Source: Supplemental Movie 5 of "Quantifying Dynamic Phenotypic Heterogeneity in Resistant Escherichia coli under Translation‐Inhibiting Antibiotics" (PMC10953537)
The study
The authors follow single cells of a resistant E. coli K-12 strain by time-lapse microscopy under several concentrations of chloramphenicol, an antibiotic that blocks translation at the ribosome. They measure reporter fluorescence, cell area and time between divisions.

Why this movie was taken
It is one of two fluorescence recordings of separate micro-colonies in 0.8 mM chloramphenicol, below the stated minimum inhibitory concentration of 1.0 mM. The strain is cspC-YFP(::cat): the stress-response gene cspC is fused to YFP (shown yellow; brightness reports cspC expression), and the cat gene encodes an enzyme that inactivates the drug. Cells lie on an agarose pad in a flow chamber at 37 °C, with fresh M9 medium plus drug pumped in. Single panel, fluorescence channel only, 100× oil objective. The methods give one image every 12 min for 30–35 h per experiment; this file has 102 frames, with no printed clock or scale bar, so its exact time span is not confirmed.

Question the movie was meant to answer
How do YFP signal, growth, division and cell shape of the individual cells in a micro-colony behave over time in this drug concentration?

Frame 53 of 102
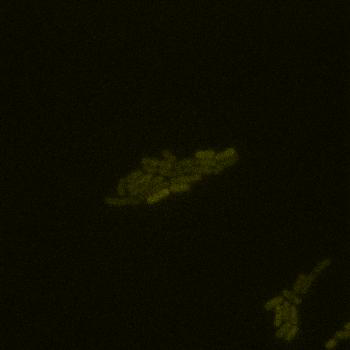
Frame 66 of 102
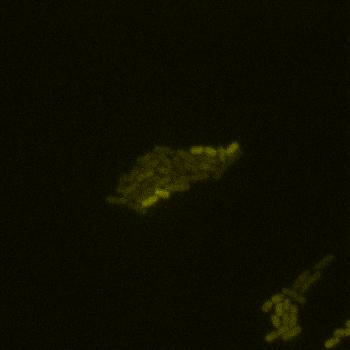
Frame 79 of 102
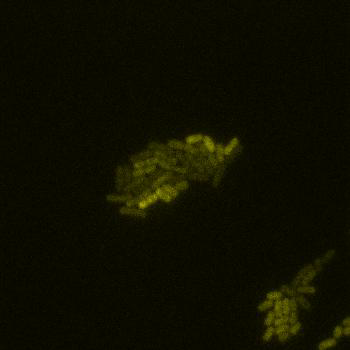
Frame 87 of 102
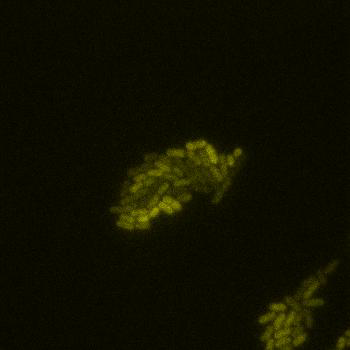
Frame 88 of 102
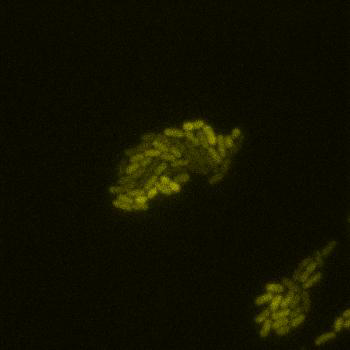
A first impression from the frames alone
Separate micro-colonies turn up CspC-YFP within a similar window. Seen: all groups are dim before about frame 44. The main patch's first bright rods are clear by frames 49-55, the neighbouring group's base is brighter by about frames 61-66, and the third group is bright when visible around frames 61-70. Cells at the side edge are faint in frames 35-41 and brighter in frames 78 and 89-97. These groups differ in size and packing, so local crowding or colony size explains a shared window poorly. Inference: a common time-dependent cue (drug level, medium, oxygen, accumulated illumination) probably permits the rise, while cell differences decide who responds first. Focus also improves near frame 50, so part of the onset could be optical.

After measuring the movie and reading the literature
Neighbouring bacterial colonies brighten at nearly the same time
In one film of drug-resistant E. coli under a sub-inhibitory dose of chloramphenicol, three colonies that do not touch, from about two cells to a few dozen, stay dim for about 40 frames and then all start to gain a fluorescent stress-protein reporter within about ten frames; what sets that common time was not tested.

The cause of the shared timing could not be tested: there is no record of drug, flow or time since exposure, and only two films at this dose. What follows about cause is inference.

Resistant E. coli carrying cat were filmed in 0.8 mM chloramphenicol, with CspC-YFP reporting one stress gene. In movie 5 all three groups that can be timed stay flat for about forty frames and then climb at similar rates, with breaks at frames 49, 47 and 41 and 46-49, 42-47 and 39-44 across fit windows. The first reader placed the neighbour's rise too late, and the side-edge object cannot be timed. The window is loose: time to 1.5 times baseline spreads over 18 frames, and single cells differ far more.

The rise is not optical. Background and sharpness are steady, and one tip cell stays dim while its group more than doubles.

Movie 6 agrees in part. Three of five groups, including a single isolated cell, accelerate around frames 23-32, but on a rising baseline; one group shows no clear rise before merging, one edge-cut group breaks earlier, and the chain's break depends on the window. Small groups are not later than large ones, so local crowding is a poor explanation.

I favour a common history: cells met drug and pad together, and expression recovers slowly through CAT feedback. The paper's pooled 0.9 mM cells are dim at 10 h and two-peaked at 20 h, unlike 0.5 mM. A chamber-wide change remains possible, since CAT cells can clear the drug from shared medium, although pumping continued. Growth measurements disagree and decide nothing. Light dose is untested.

The paper models switching at constant probability. At its 0.8 mM values, none of 150 simulated runs stays silent as long as movie 5 does, even allowing twenty frames for YFP build-up; the measured bright fraction is near zero until frame 47 and its apparent rate then climbs about sixfold before easing. Against this, a much lower early rate with build-up gave 17% of runs, and a small spread alone arises by chance in 32%. Counts are area-based.

The source plots pooled time dependence and late-rising single cells at quite different times, and its 0.8 mM maps pool all times. In what I read it does not compare colonies. The nearest outside papers concern collective detoxification and history-dependent adaptation. The finding is real and modest: a new instance of a known delayed response, with timing as the new part.

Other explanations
1. External change in the chamber (drug decline, nutrient, oxygen, pad-wide detoxification), about 28%. For: would align groups; CAT cells can clear Cm from a shared medium (PMC5189934). Against: continuous perfusion; no growth speed-up seen in the main patch. Growth evidence is weak: fixed-threshold area gives about 0.021 per frame before and after onset (inference), adaptive gives 0.026 falling to 0.014 in the main patch but 0.013 rising to 0.016 in the neighbour. Test needed: flow and drug log, or fresh drug mid-run; cannot be run here.
2. Accumulated laser exposure, about 8%. Common to all groups; no unexposed field. Batch data imaged at only a few time points shift similarly, which argues against it by inference.
3. Local crowding or colony size, about 3%. Groups of one or two cells rise with or before large ones.
4. Focus, lamp, gain or display, about 2% (a check against).
5. Independent constant-rate switching, about 4%. Silent period does not fit at published 0.8 mM rates, but a much lower early rate plus slow build-up is not fully excluded.

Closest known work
Nearest: PMC10953537 (source, opened). Same cells, low/high CspC-YFP states, CAT feedback, pooled time histograms and late-rising single cells. Left as new: the onset window shared by separate micro-colonies, and the misfit to constant-rate switching at 0.8 mM.
PMC5189934 (opened, passages): CAT cells remove Cm so sensitive cells grow out after about 8 h. Differs: two strains and species, growth not a stress reporter, no perfusion.
PMC9090333 (opened, passages): E. coli under steady Cm in flow slowly recovers growth, dependent on history. Differs: resistance gene deleted.
PMC9093743 (opened, passages): tetracycline-resistant E. coli colonies, expression set by position and nutrients. Differs: within-colony gradients.
PMC4059556 (CAT growth bistability): not in the open collection, not read.
None of my ten or fewer searches returned synchronous onset across separate micro-colonies; this is a limited search.

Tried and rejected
Focus or lamp onset: rejected. Total-flux breakpoints: dominated by groups merging and moving at the edge, discarded. Growth change at onset: methods and groups disagree, no claim. Side-edge object: cannot be timed. Movie 4 segmentation: failed. Movie 6 chain: break moves from 24 to 44 when the late plateau is included. A first attempt at the simulation returned nothing and was rerun. Cell counts are area estimates, not tracked lineages; the simulation assumed 4, 2 and 1 founders and a 35-frame doubling.

